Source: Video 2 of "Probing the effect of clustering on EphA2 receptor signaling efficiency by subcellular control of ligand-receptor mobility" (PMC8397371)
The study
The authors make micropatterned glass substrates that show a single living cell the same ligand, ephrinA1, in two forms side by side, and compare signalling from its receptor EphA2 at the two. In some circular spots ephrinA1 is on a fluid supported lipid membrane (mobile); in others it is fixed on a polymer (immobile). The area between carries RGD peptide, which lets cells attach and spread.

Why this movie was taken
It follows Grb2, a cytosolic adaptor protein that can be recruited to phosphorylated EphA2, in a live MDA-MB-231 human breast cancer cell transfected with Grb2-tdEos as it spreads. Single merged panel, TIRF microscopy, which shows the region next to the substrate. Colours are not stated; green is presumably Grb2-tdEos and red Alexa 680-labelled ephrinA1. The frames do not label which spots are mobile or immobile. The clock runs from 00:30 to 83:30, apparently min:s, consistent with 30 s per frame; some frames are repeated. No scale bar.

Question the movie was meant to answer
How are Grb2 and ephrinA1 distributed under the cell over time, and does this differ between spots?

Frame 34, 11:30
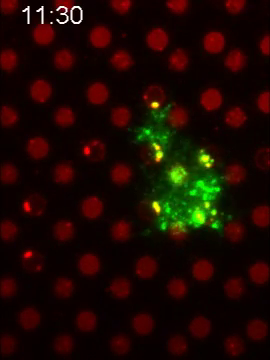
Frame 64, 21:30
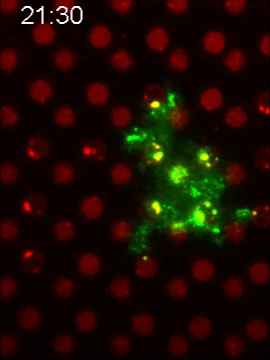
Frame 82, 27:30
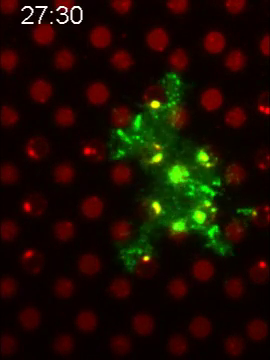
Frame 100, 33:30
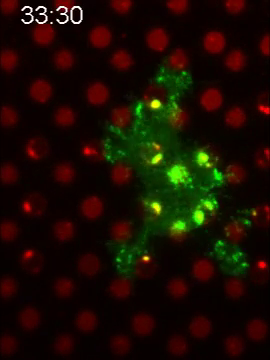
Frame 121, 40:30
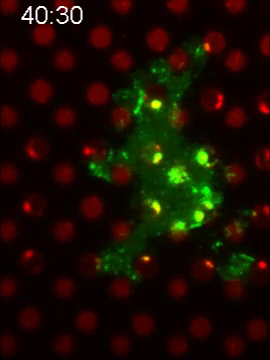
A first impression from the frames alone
Two ephrinA1 clusters in one spot under the same cell diverge: one keeps Grb2, the other loses it but persists. Seen: at 07:30-11:30 the upper-rim punctum in this spot carries strong Grb2 with ephrinA1, like its neighbour. From about 17:00-22:00 it becomes Grb2-poor, it is nearly ephrinA1-only by about 43:00, and it stays so to 83:30. The larger cluster in the same spot keeps high Grb2. The notes do not mention this. Established: Grb2 needs phosphotyrosine to dock, and phosphatases or receptor loss can end docking. Inference: an untransfected neighbour cannot easily explain this, because the punctum once had this cell's Grb2 and lies under its body. Individual receptor clusters may therefore switch off locally while ligand stays condensed, perhaps through dephosphorylation, ligand shed or cleaved from receptor, or a pinned aggregate the membrane has lifted away from. It suggests ligand clustering and adaptor recruitment can come apart within one small patch of membrane.

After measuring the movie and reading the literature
One ligand cluster loses its signalling adaptor
In one spot under one spreading cancer cell, a cluster of the signal ephrinA1 gradually lost almost all of its Grb2 adaptor protein but kept much of its ligand, while a neighbouring cluster in the same spot kept its Grb2; why is not known.

First, what could not be tested. The cause needs an EphA2 or phosphotyrosine signal, a membrane marker and recovery or inhibitor experiments. The movie has none, and none of the three other movies shows Grb2 over time in such clusters. The finding rests on one corral of one cell.

EphrinA1 on a fluid membrane patch is gathered by EphA2 into clusters, and Grb2 docks where EphA2 is phosphorylated. The first reader said that two ephrinA1 clusters in one mobile spot part ways, and they do. The upper punctum keeps one site for 83 minutes. Its Grb2 excess falls from at least 194 to 13 while bleach-corrected ephrinA1 falls from at least 196 to 121. The lower cluster holds most of its Grb2 (182 early, 134 at the end). Late and unsaturated, two rim stretches with similar ephrinA1 (113 and 122) carry Grb2 of 55 and 154 over a cell background of about 45.

Artefacts do not explain this: the neighbour shares bleaching and focus, bleed-through is 2-4%, and green shows no dip over the punctum. Fig 3B shows what looks like the same spot in separate channels, with the same end state.

It is not general. Of four clusters measured under the cell body, only this one lost its Grb2. Of twelve tracked clusters in this cell, five end or dip near or below half their starting ratio, two of them because the cell process withdrew, and seven do not.

Details need correcting. The fall is slow, over about 43 minutes, not complete by 22. A Grb2-rich piece buds off early and joins the lower cluster. Most Grb2 is lost together with ligand (slope 0.49, intercept 116). Only the last step, from 47 to about 21-25, happens at flat ligand. Diffuse Grb2 nearby also falls, 76 to 47.

The separation of ligand clustering from Grb2 is therefore measured; switching off is inferred. My preferred reading, about even odds, is that signalling complexes leave and expose ephrinA1 held at the corral edge, as rim puncta in cell-free corrals suggest. Against it, the residue is brighter than most such puncta, the site is never seen before contact, and co-departure does not explain the flat-ligand step. Dephosphorylation of engaged EphA2 is possible (about 20%); PTP1B can act on EphA2 at cell contacts.

The paper averages whole corrals and does not mention it. The nearest known result opened is signals fading on persisting Fc-receptor clusters. Fig 3 supplement 1 was read only as a caption. A real observation, with a possibly ordinary cause.

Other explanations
1) Local switch-off of receptors still bound to ligand (e.g. dephosphorylation by PTP1B at contact sites). For: flat-ligand phase, cell membrane apparently present, neighbour unaffected. Against: most of the Grb2 fall coincides with ligand loss; no EphA2 or pY signal. About 20%.
2) EphA2 cleaved or endocytosed without its ligand. Same pixels, not separable. About 12%.
3) An untransfected cell's process takes over the punctum under this cell. For: green-free neighbour cluster one corral pitch away (87,151). Against: this cell's diffuse green stays over the punctum; decline is slow, whereas (207,263) drops stepwise. No bright-field to exclude it. About 10%.
4) Membrane gap or lift-off. Against: no green dip. A small gap is not excluded. About 5%.
5) Artefact: bleaching, focus, drift, saturation, bleed-through. Against: neighbour about 10 px away keeps Grb2; fixed position; late matched-ligand comparison unsaturated; bleed-through 0.02-0.04. About 3%.

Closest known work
Nearest opened: PMC4789268 (passages). On supported bilayers, FcR-IgG cluster signal stays constant while associated BtkPH and actin signals are transient. Same: a downstream reporter fades on a persisting ligand cluster. Differs: other receptor and cell, lipid sensor rather than adaptor. Left as new: the ephrinA1-EphA2-Grb2 example, with a sister cluster in the same corral keeping Grb2; one corral only.
PMC8397371 (source, opened): same cell's end state in Fig 3B, not described.
PMC3360045 (opened, passages): PTP1B inhibition raises EphA2 phosphorylation at cell-cell contacts, read by dSH2-YFP. Gives a mechanism; no single-cluster time course or Grb2.
PMC4560775 (opened, passages): EphA2 dephosphorylated mainly after internalisation and at stabilised contacts. Mechanism only.
PMC3813591 (not opened, search opening only): phosphatase activity on T-cell microclusters. Greene 2014 (cited by the source) not found by search, not read.

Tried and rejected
Later aggregate replacing the first: rejected, fixed site over 250 frames. Bleaching or focus alone: rejected, neighbour keeps Grb2. Bleed-through: 0.02-0.04. Visible membrane gap: no green dip. Grb2 and ligand merely falling together: true for most of the fall, but not for the late phase or the residue. (254,213) and (207,263) set aside as repeats because the green process withdraws. General loss of this cell's Grb2: local diffuse green does fall (76 -> 47), but 3 of the 4 cell-body clusters keep their ratio. First crop missed the punctum.

